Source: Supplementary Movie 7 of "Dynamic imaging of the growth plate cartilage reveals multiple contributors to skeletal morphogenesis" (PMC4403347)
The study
The authors culture metacarpals (forelimb long-bone cartilage) from bird embryos in grooves cast in agarose, film them on an inverted laser scanning microscope and track individual cells to ask which cell behaviours shape the growing skeleton. The main data are from chick; quail is used for comparison.

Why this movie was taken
It is the unsegmented view of the quail sample. The explant comes from a transgenic quail expressing H2B-mCherry constitutively, so nuclei are red; matrix and cell outlines are not labelled. No treatment is mentioned. It is a single panel, a transverse view of an 80 µm thick volume imaged with one-photon 561 nm excitation at 1 µm optical sections. The caption says it covers the lower resting zone, the whole proliferative zone and the upper prehypertrophic zone; these are not marked in the frames, and which end is distal is not labelled. The printed clock runs from 0:00:00 to 17:08:21 (read as h:min:s) over 17 frames, about 64 min apart. Scale bar 50 µm.

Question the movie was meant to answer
How do the nuclei and the tissue change in position and arrangement over time in quail cartilage in culture?

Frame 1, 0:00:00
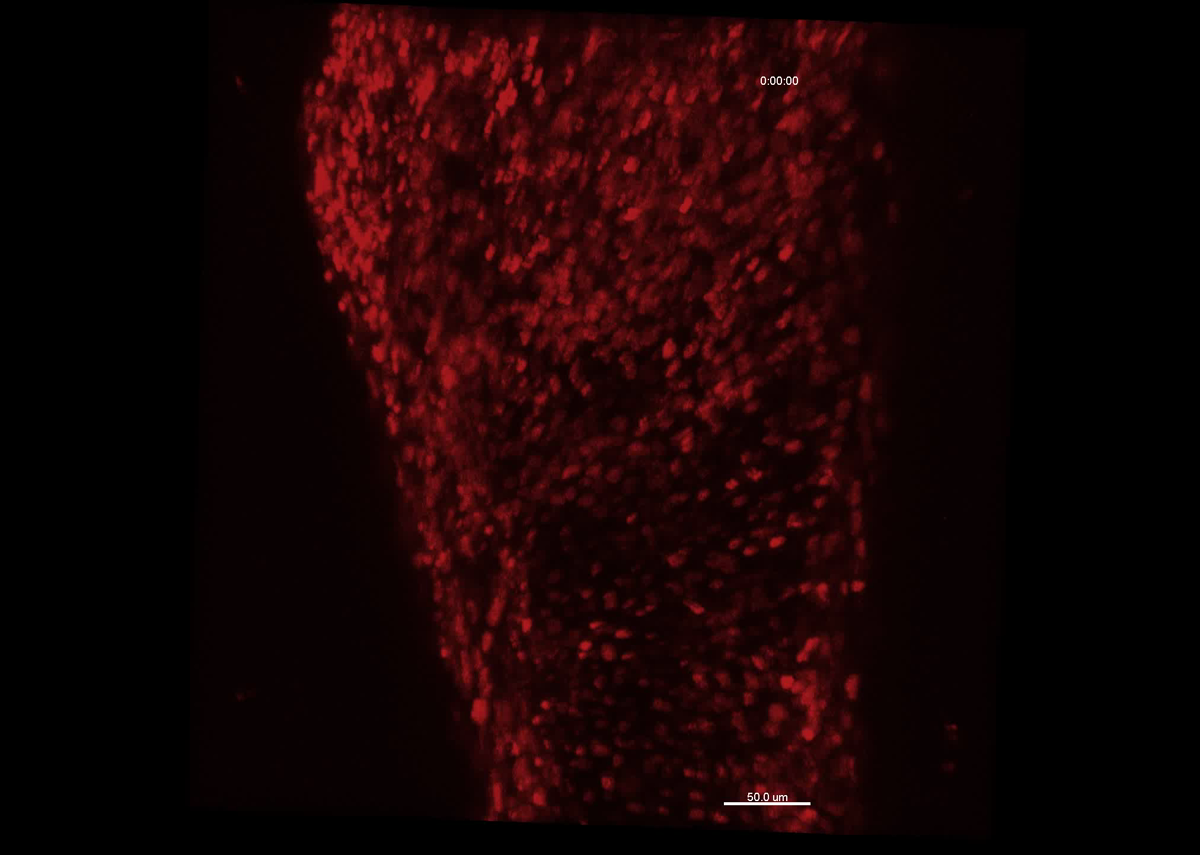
The growth plate is the cartilage engine that lengthens a long bone. From other work, round resting chondrocytes feed a proliferative zone of flattened cells that divide and stack into columns. These cells then leave the cycle, become prehypertrophic and swell, while secreted collagen II and aggrecan push them apart and the perichondrium sheathes the rod and helps restrain its girth. H2B-mCherry marks chromatin, so nuclear spacing, shape and mitoses can be read here, but matrix and cell volume only indirectly.

At the start, the explant is already zoned. Nuclei crowd together at the broad end, probably the resting side. Toward the narrow end they lie farther apart with dark gaps between them, as expected where chondrocytes have more matrix or cytoplasm, so this is probably the prehypertrophic side. Between them, many nuclei are elongated obliquely or across the long axis, consistent with flattened proliferative cells, although tidy columns are not obvious. Dense nuclei along the flanks, many elongated lengthwise, are probably perichondrium; their brightness may partly reflect shallower depth.

The test is whether this tissue grows in culture, and whether nuclei separate evenly or mainly along the bone axis, through division, matrix deposition, cell enlargement or rearrangement. One frame cannot yet distinguish these.

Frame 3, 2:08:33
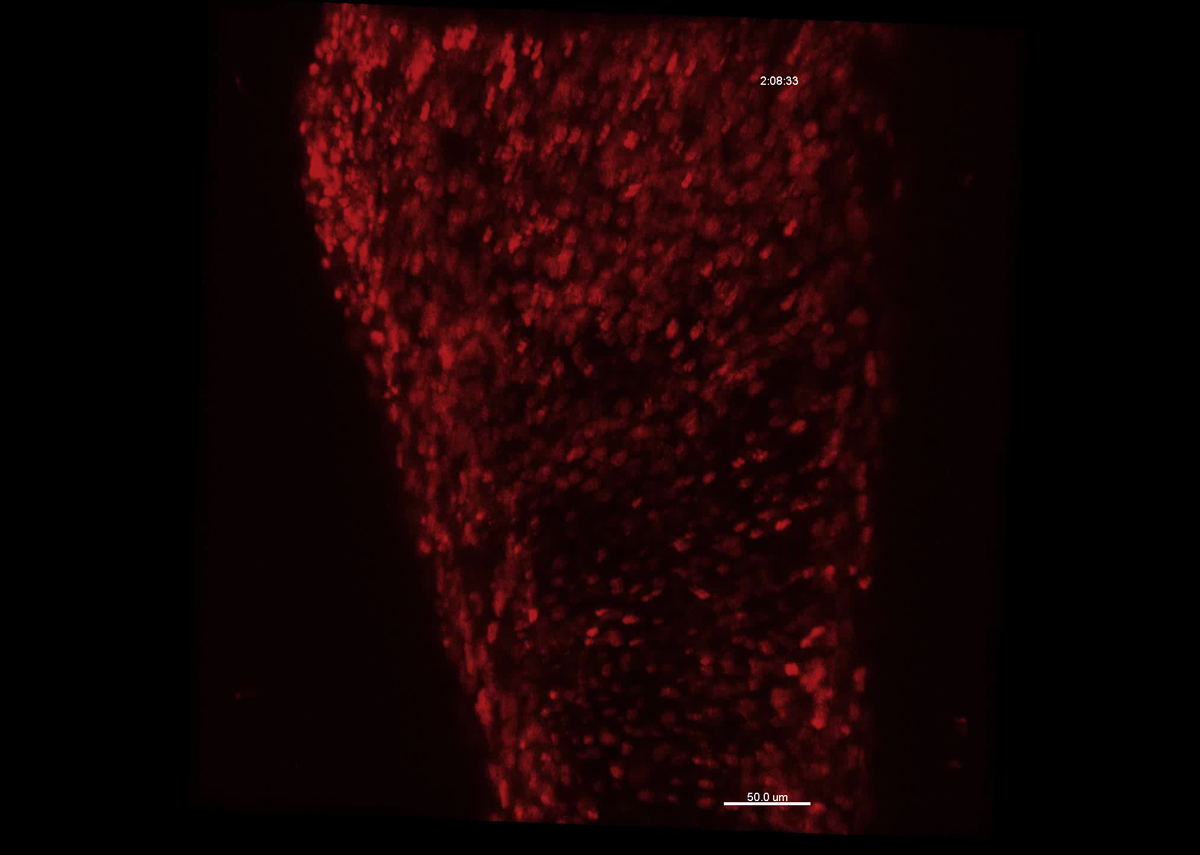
The cartilage is slowly lengthening, and its cells separate along the bone axis without trading places. Recognisable nuclei all shift toward the broad end, by roughly 13–14 µm in the crowded region but only 6–8 µm near the narrow end, at a fairly steady pace. Uniform drift, or growth outside the field, could carry the whole explant, but neither explains that difference: the tissue between has stretched by about 2%. Nuclei in the broader part also spread slightly sideways, so expansion is not purely axial, though rotation or tilt could contribute.

Clusters and oblique rows keep their neighbours, which argues against active cell migration or large-scale intercalation so far. Probably the cells are being carried passively by small local gains in matrix and cell volume, with the proteoglycan-rich matrix drawing in water; H2B cannot separate these. A few close nuclear pairs could be recent daughters, but no division can be followed clearly, and new columns are not evident.

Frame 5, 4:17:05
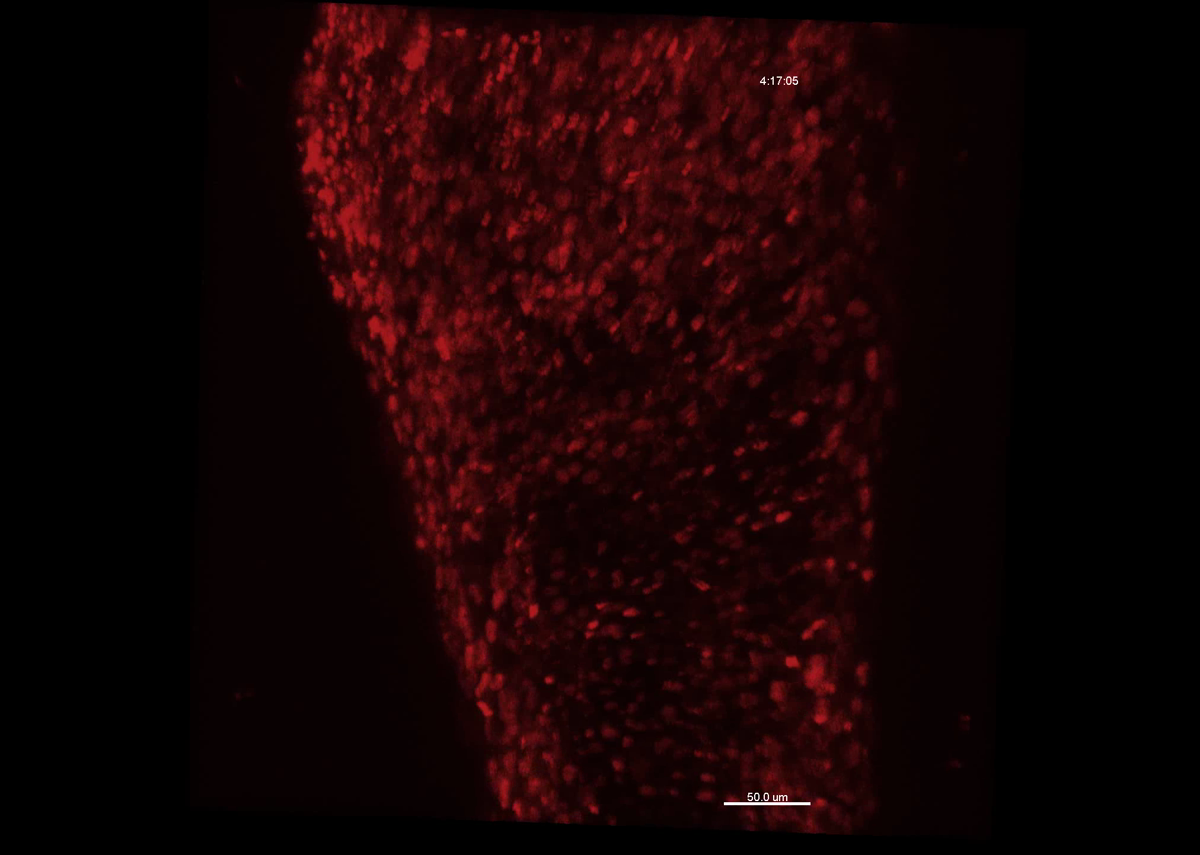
The cartilage keeps expanding, but more slowly. Recognisable nuclei travel about 7 µm in the crowded, probably resting, region, 5 µm through the middle and 3–4 µm near the narrow end. The tissue between has stretched by only about 1%, roughly half of the previous gain. The crowded side separates somewhat more, by about 2%, but the middle and narrow parts still lengthen by about 1%, so no zone has stopped. The sloping flank also moves outward by about 2 µm at the broad end while the opposite flank moves out by less than 1 µm, so girth grows only slightly; some of that could be tilt.

Local pairs and oblique rows of nuclei still hold together as they move, which strengthens the case for passive transport over migration or intercalation. Probably matrix and cell volume are increasing along the whole visible length; without outlines, the share of each zone's cells is inference. The slower pace might reflect flagging growth, or recovery of the explant from mounting, while the smaller shared shift could mean less settling or push from tissue outside the field. No division can be followed convincingly.

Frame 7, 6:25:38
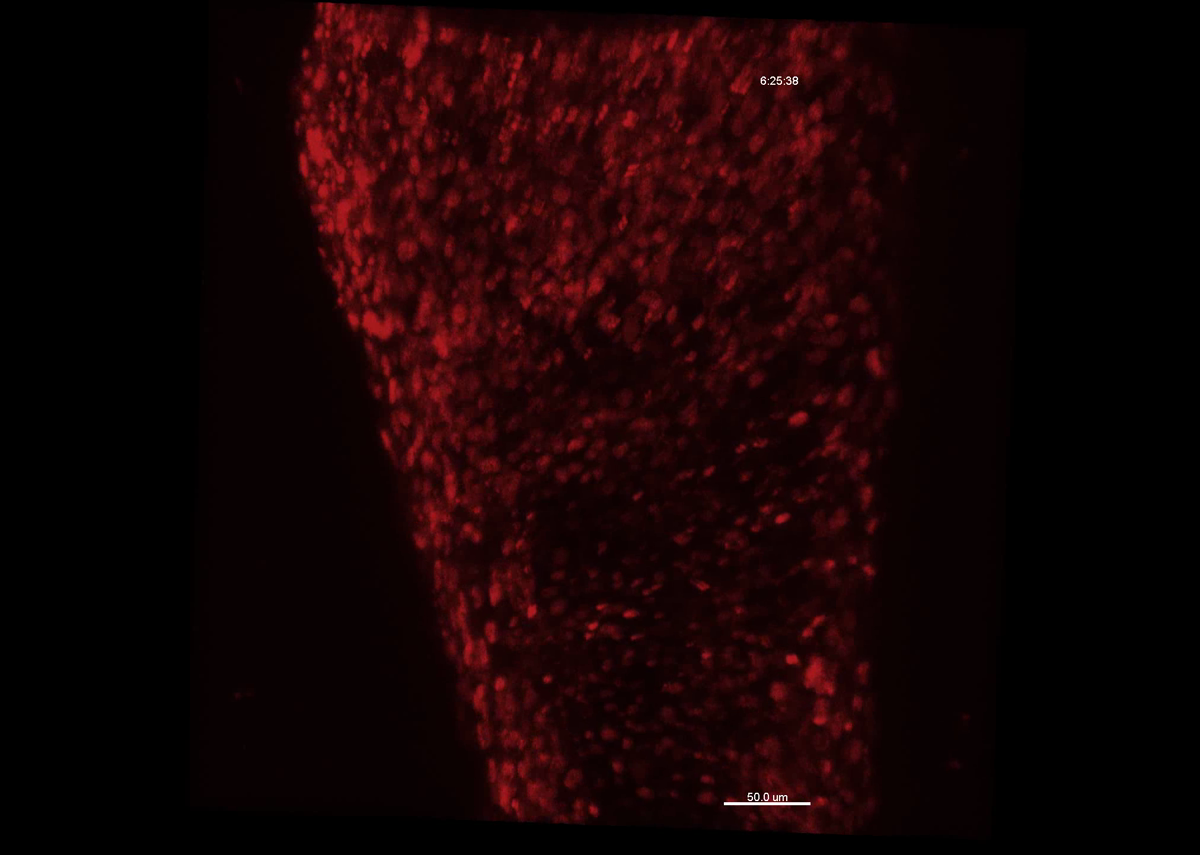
The cartilage now lengthens at its slowest, by only about half to one per cent, with no clear hot spot. Recognisable nuclei still move 2–3 µm toward the broad, probably resting, end there and 1–2 µm in the middle, but those near the narrow end halt and then edge slightly the other way. The rod is therefore still stretching a little, but no longer shifting as a whole. This could reflect reduced matrix or volume gain in culture, with less push from tissue outside the field. The flanks widen little.

A chondrocyte divides in the upper proliferative middle: one broad nucleus gives way by 5:21:22 to two smaller, brighter ones about 8 µm apart, lying nearly across the bone axis. That is the orientation expected of proliferative chondrocytes, whose daughters in chick first lie side by side (PMC5634781). A second, less clear pair appears nearer the opposite flank by 6:25:38. The other chondrocytes keep their oblique rows, without clear intercalation or column formation.

Along the sloping flank, nuclei rearrange more: one cluster slides several micrometres, mostly in the first hour, and a conspicuous nucleus near the narrow end is no longer seen. Probably perichondrial cells are less tightly held than matrix-embedded chondrocytes, although loss from view, or cell death, could explain the missing nucleus.

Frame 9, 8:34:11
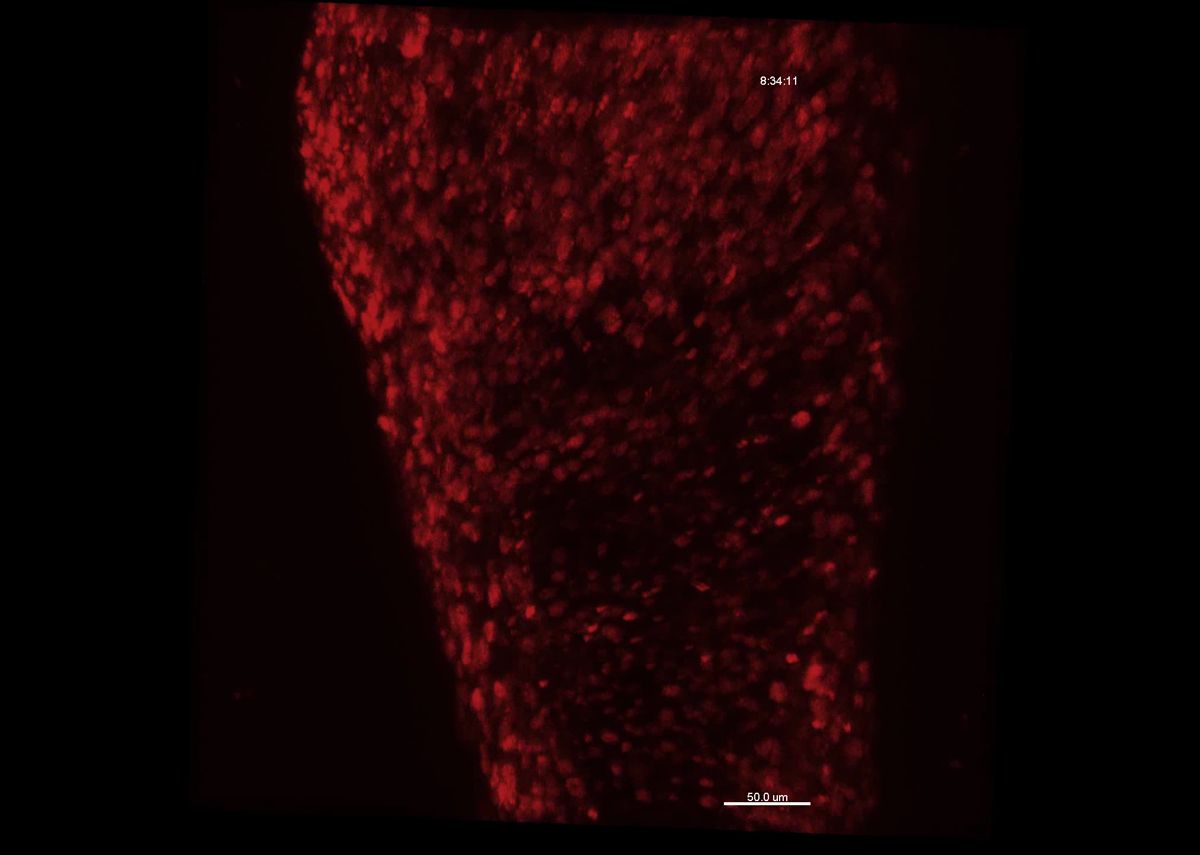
The cartilage lengthens faster again, by about 1.6%, although most nuclei hardly travel. Recognisable nuclei near the broad, probably resting, end move 3–5 µm toward it and those in the middle about 2 µm, while nuclei at the narrow end drift about 1 µm the other way. The two ends move apart around a nearly still zone, so small displacements here do not mean little growth. All zones share in the stretch, as expected if matrix and cell volume increase along the whole visible length, with the chondrocytes carried passively. Less push from outside the field would explain the missing shared shift.

Division goes on during this stretch. Just above the sparse middle, a nucleus that lies broad across the bone resolves by 7:29:55 into two lying side by side, and a fainter pair in the same orientation appears below it by 8:34:11. Neither has begun to stack into a column, and oblique rows persist around them.

Cells at the flanks change more. Along the sloping edge, compact clusters loosen into separate nuclei, consistent with rearranging perichondrial cells, though a small shift in depth could contribute. On the opposite flank, one large bright nucleus gives way to two smaller ones along the bone axis; this could be a division or replacement by neighbours. A bright inner nucleus turns from oval to rounder without leaving its place, perhaps by rotating.

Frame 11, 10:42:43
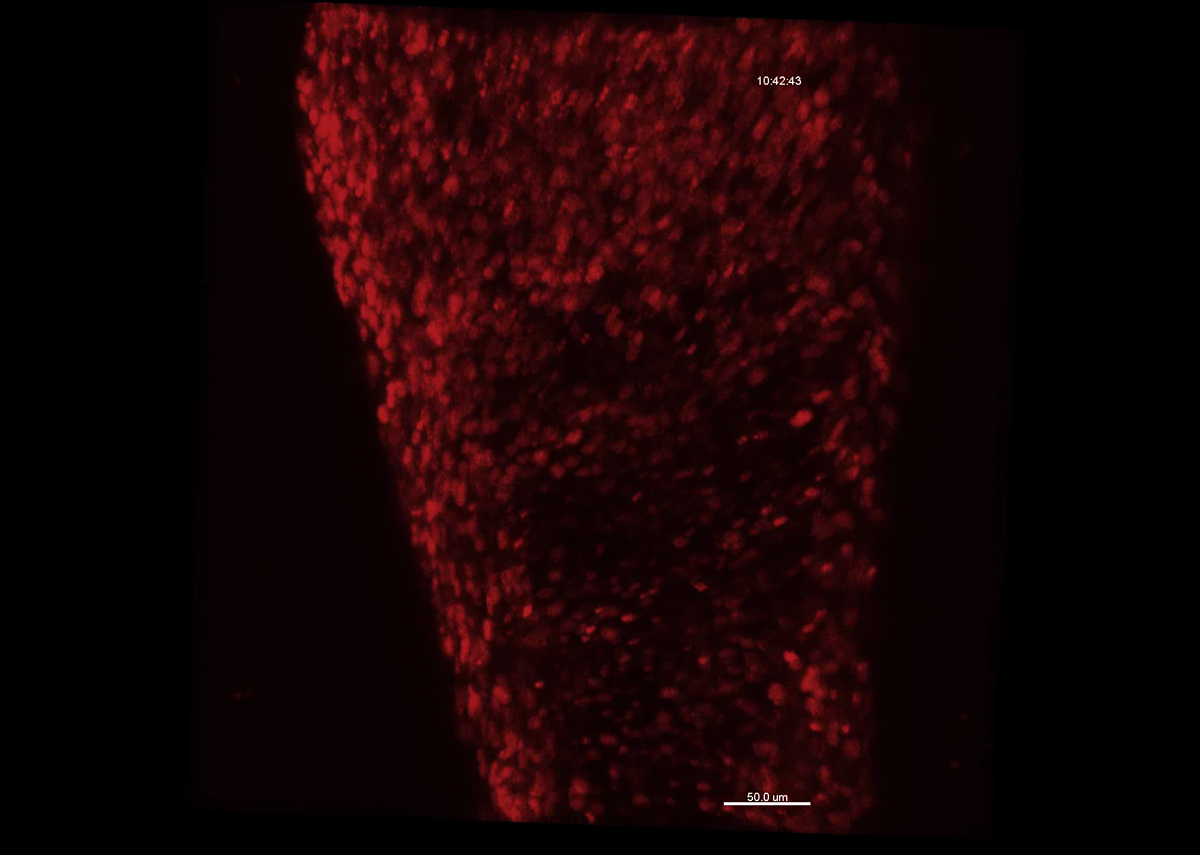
The cartilage goes on lengthening at much the same rate, about 1.5%, even though the explant as a whole stays put. Recognisable nuclei near the broad, probably resting, end move about 4 µm toward it and those in the middle 1–3 µm, while those near the narrow end stay still or slip about 1 µm the other way. The tissue therefore stretches around an almost stationary zone, mostly through the middle and narrow parts rather than among the most crowded cells. Neighbouring chondrocytes keep their places and oblique rows, so matrix and cell-volume gain between them probably carries them apart; the tissue hardly widens.

Some nuclei change outline without travelling. The bright inner nucleus that had rounded up is oval again, which fits turning or reversible shape change better than lasting differentiation. Two large nuclei just below the crowded zone become narrower and more lengthwise, although a shift in depth could do this. No new division can be followed convincingly.

Cells on the sloping flank remain the most mobile: one compact cluster opens into separate nuclei within the first hour, then keeps reshuffling. That supports a looser perichondrium around a stable interior.

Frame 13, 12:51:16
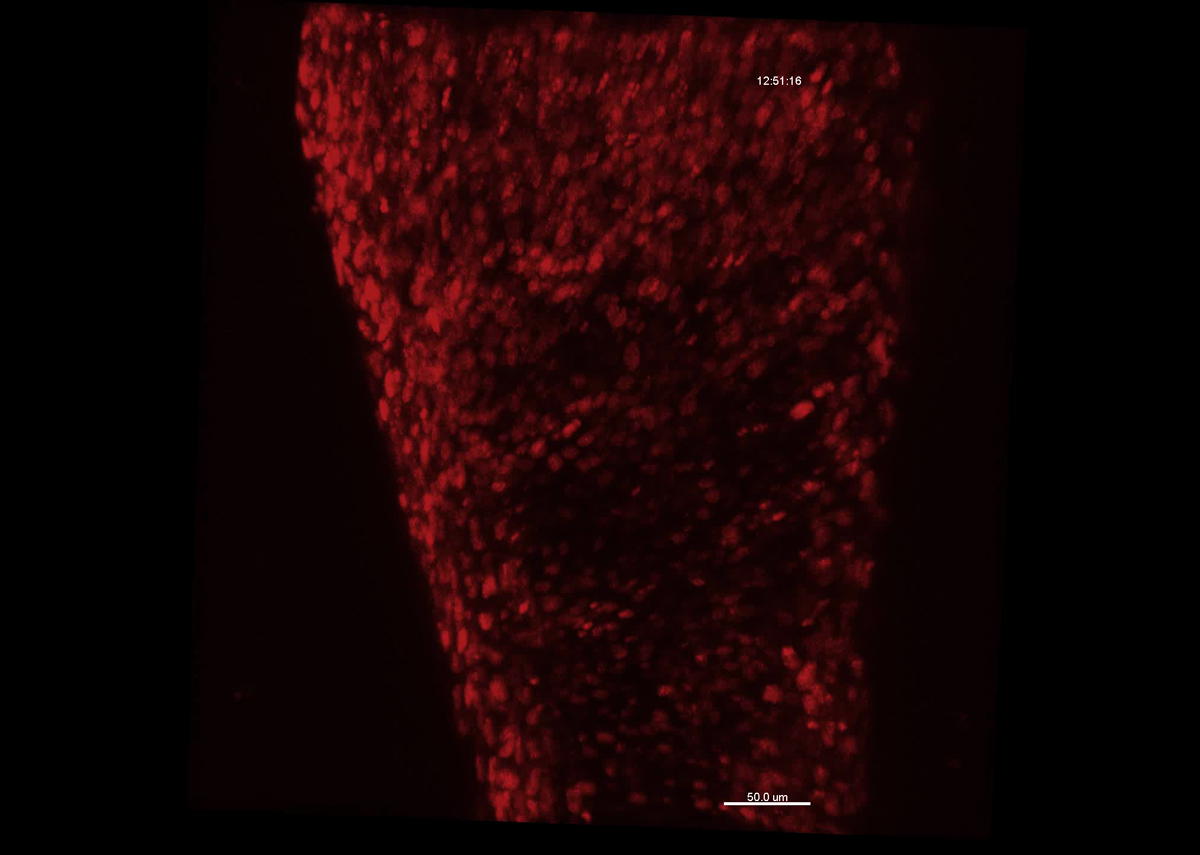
The cartilage keeps lengthening at its recent rate, by about 1.5%, and now the whole rod also shifts toward its broad, probably resting, end. Recognisable nuclei travel that way by about 6–7 µm at the base of the crowded region, 4–5 µm through the middle and 1–2 µm near the narrow end. The stretch is even over both hours and greatest in the middle and narrow parts. What has changed is the shared motion, which could come from growth outside the field, or from release of friction against the groove. Oblique rows and most neighbours persist, which again favours passive carriage as matrix and cell volume increase.

Several chondrocytes divide. In the oblique rows of the middle, one bright oval nucleus becomes two lying obliquely by 11:46:60. Two others, in the sparse middle and near the narrow part, become side-by-side pairs about 10 µm apart by 12:51:16. In the crowded zone beside the opposite flank, a round bright nucleus becomes two parallel narrow ones, as expected just after chromosome separation. Division thus spans several zones.

Just below the crowded zone, two large nuclei end about 8 µm farther apart lengthwise, one becoming a broad oval. That suggests local separation, though a nucleus from another depth may have replaced it.

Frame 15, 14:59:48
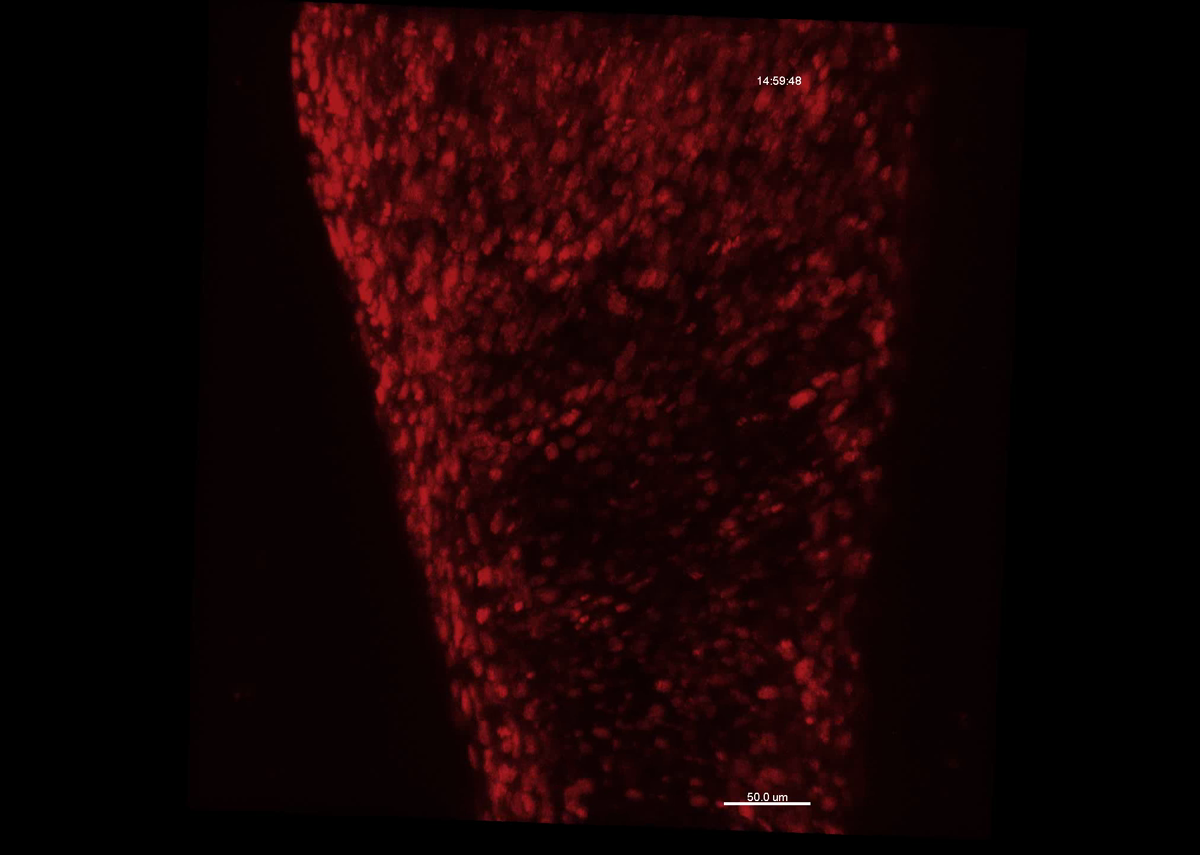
The cartilage keeps lengthening, by about 1.5–2%, while the whole rod still shifts toward its broad, probably resting, end. Recognisable nuclei travel by about 8 µm inside the crowded region, 7 µm at its base, 5–6 µm in the proliferative middle and 2–4 µm near the narrow end. The pace is similar in both hours, which fits sustained matrix and cell-volume gain better than one sudden release of friction. The middle and narrow parts also slide about 2 µm sideways, toward the sloping flank; that is a shift of the rod, not narrowing.

Divisions continue. By 13:55:32 one nucleus near the sloping flank, toward the narrow end, gives way to two. By 14:59:48 a diffuse nucleus in the middle becomes two narrow parallel ones, and a round one in the broad part near the opposite flank becomes two side by side. Such slim, parallel daughters fit recent chromosome separation. Earlier pairs mostly still lie across the bone axis, so division adds cells here without yet adding columns.

Most oblique rows keep their neighbours, again favouring passive carriage. The broad oval nucleus below the crowded zone is an exception: it narrows, tilts and stays nearly in place as its surroundings advance. That cell may lie at another depth, so its earlier separation is weak evidence for local expansion.

